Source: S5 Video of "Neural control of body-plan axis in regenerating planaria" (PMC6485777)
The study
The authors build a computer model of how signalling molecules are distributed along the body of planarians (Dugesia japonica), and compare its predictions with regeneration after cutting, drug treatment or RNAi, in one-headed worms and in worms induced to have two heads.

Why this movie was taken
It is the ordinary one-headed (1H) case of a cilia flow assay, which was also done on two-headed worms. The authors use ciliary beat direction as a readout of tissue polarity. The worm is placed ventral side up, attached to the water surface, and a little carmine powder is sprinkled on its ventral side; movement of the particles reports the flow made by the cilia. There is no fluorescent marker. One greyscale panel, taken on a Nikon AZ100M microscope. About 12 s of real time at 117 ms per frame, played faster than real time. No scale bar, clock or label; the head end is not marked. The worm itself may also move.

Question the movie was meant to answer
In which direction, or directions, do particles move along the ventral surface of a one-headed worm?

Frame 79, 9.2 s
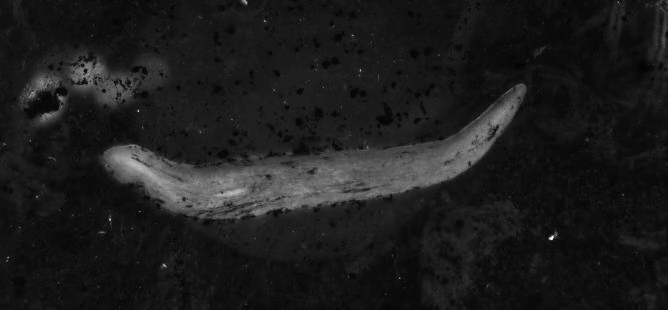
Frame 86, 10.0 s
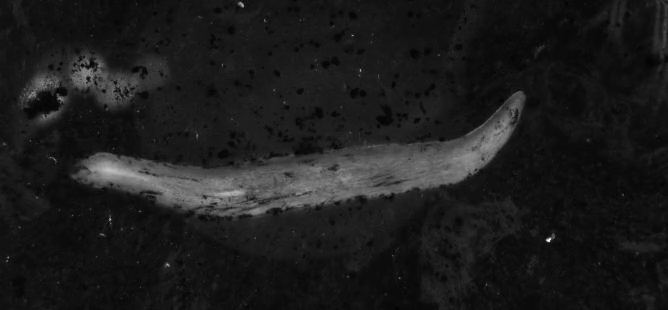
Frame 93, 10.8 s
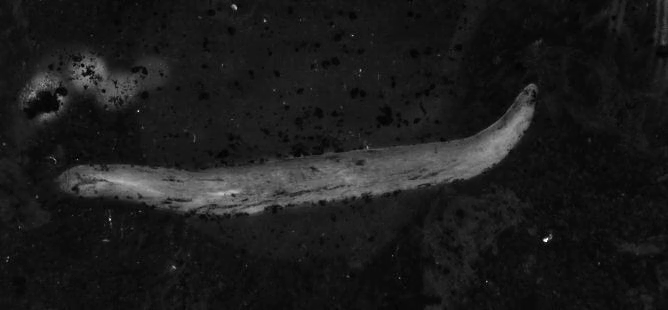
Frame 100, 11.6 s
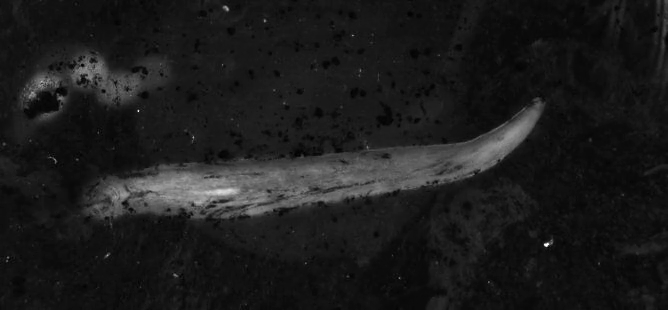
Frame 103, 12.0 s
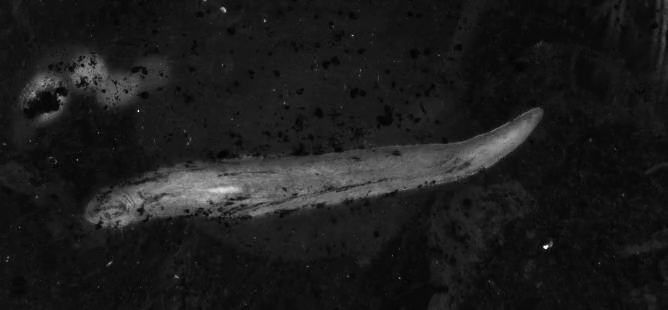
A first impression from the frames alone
Head withdrawal may fold a carmine-laden mucus sheet and print a transverse line that the cilia then carry tailward. Seen: as the head tip pulls back after about 11.0 s, several nested curved ridges appear across the head at 11.3 s, with a branched dark line just behind them. Both move toward the trunk through 12.0 s, even as the tip reaches forward again. The branched line resembles the neck line of 0.0-0.6 s, which was also transverse and forked, and which kept its form to the tail. Inference: the early transverse lines at neck, mid-body and rear may be older folds of the same kind, so the ventral surface would act like a moving tape recording earlier head withdrawals. The formation of the earlier lines is not in the movie. Epidermal wrinkling is a live alternative for the ridges.

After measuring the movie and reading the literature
Slime-like film wrinkles on head, drifts tailward
In one event at the end of the movie, a wrinkled powder-stained film with a forked dark line appears over the worm's head and is carried tailward in one piece, but it appears while the head is still reaching out, and none of four earlier head shortenings left such ridges.

The worm lies ventral side up and its cilia carry carmine from the blunt left end, taken as the head, to the pointed right end. The first reader saw curved ridges and a forked dark line near the head in the last second, and proposed that head withdrawal folds a mucus sheet and prints a line that travels tailward.

What cannot be tested comes first. There is one such event in one worm, no mucus label, and the other cilia-flow movie is too coarse. The lines already present at frame 1 cannot be traced to their origin, and re-extension is too slight to test the reader's own refutation.

The structures are real. Nested ridges about 3 px apart and a forked line are plain from frame 93, track at correlations of 0.8-1.0, and are not a splice or a general loss of focus.

They belong to a moving surface layer, not to wrinkled skin. Along the body, the ridges go from about 8 to 48 px behind the head tip in ten frames, while the body shortens from 500 to 473 px; three mask thresholds agree. Ridges and fork keep a gap of 10-11 px, and carmine streaks on the trunk travel nearly as far. The frame-1 neck line likewise runs nearly to the tail. That the layer is slime is inferred: the authors note slime and powder build-up, and planarian slime is known to form sheets and folds resting on cilia.

The causal claim is weaker. A grey flap and dark line are on the tip by frames 86-90, and faint ridges by 91-92, while the tip is furthest out only at frame 93. Mid-head dimming below 0.75 occurs in frames 90-103 and in no earlier frame. Four earlier shortenings gave no nested ridges (0 of 4).

Some measurements favour the reader. The last withdrawal is the fastest (4.2 against 2.0-2.4 px/frame), ridge score rises during it, and the gap between fork and trunk streak falls from 97 to 85 px, so film is compressed then. A short branched streak also enters the head around the first shortening. Nor does my alternative suffice: only one of four extensions, the largest, brought a film. Withdrawal may well sharpen folds that already exist.

The paper reports tailward flow and slime build-up; Fig 7B and 7E show averaged arrows from motion-free stretches. None of the papers I read describes travelling folds, but particle-laden mucus carried by cilia is ordinary. In this stretch of this movie, neighbouring particles in the film are not independent measures of local ciliary beating.

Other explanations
1) First reader's: withdrawal folds the sheet and prints a line. For: ridge score rises 47 to 64 during the fastest shortening (4.2 px/frame, against 2.0-2.4); fork-streak gap falls 97 to 85 px; around W1 (frames 7-11) a short branched streak of specks enters the head. Against: line and ridges precede withdrawal; ridge-fork gap does not shrink; 0 of 4 earlier shortenings (12-20 px) show nested ridges by eye, mean score 20-32 against 54. Mid-head dimming to 0.81-0.89 also occurred at frames 1-2, 11-13, 42 and 47-49 without ridges. Sole cause about 0.15; amplifier or needing a speed threshold about 0.45.
2) Epidermal wrinkling. For: nested arcs on a shortening head. Against: ridge-tip distance grows by about 40 px. About 0.07.
3) Compression, defocus or splice. For: spacing near resolution, blurred tip at frames 96-100. Against: pattern tracks at 0.8-1.0, background sharpness 22.1-25.8, no splice. About 0.03.
4) Curling head tip, dark line its shadow. For: hooked tip at frames 89-91. Against: line leaves the tip with the carmine. Contributing at the start about 0.15.

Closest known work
Nearest opened: PMC6485777 (source): same assay, tailward powder flow, slime build-up noted; no folds or travelling lines. What is left as new: one sighting of a creased, powder-stained film on the head moving as a unit.
PMC5450325 (opened): planarian slime from rhabdites forms flattened sheets and complex folds supported by cilia; static electron microscopy of single rhabdites, no moving sheet or head motion.
PMC4799839 (opened): epidermal cilia beat within a mucus layer laid on the substrate; no particle transport or folds.
PMC9473484 (abstract only): sponge moves particle-trapping mucus over its surface; other animal.
PMC5799192 (abstract only): cilia-driven mucus transport in human airway cultures; other tissue.

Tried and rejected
Segment-wise cross-correlation is noisy with body bending, so feature tracks were preferred. Tracks before frame 91 are unreliable. The bright mid-body patch was dropped as a skin landmark (it jumps 225-222-233 and may be glare); tip, tail and body length were used instead. The transverse-line detector responds to specks (0.69 at frame 13), so it was not used for counts. The three lines present at frame 1 cannot be traced to their origin. S6 ridge scoring dropped for lack of resolution.

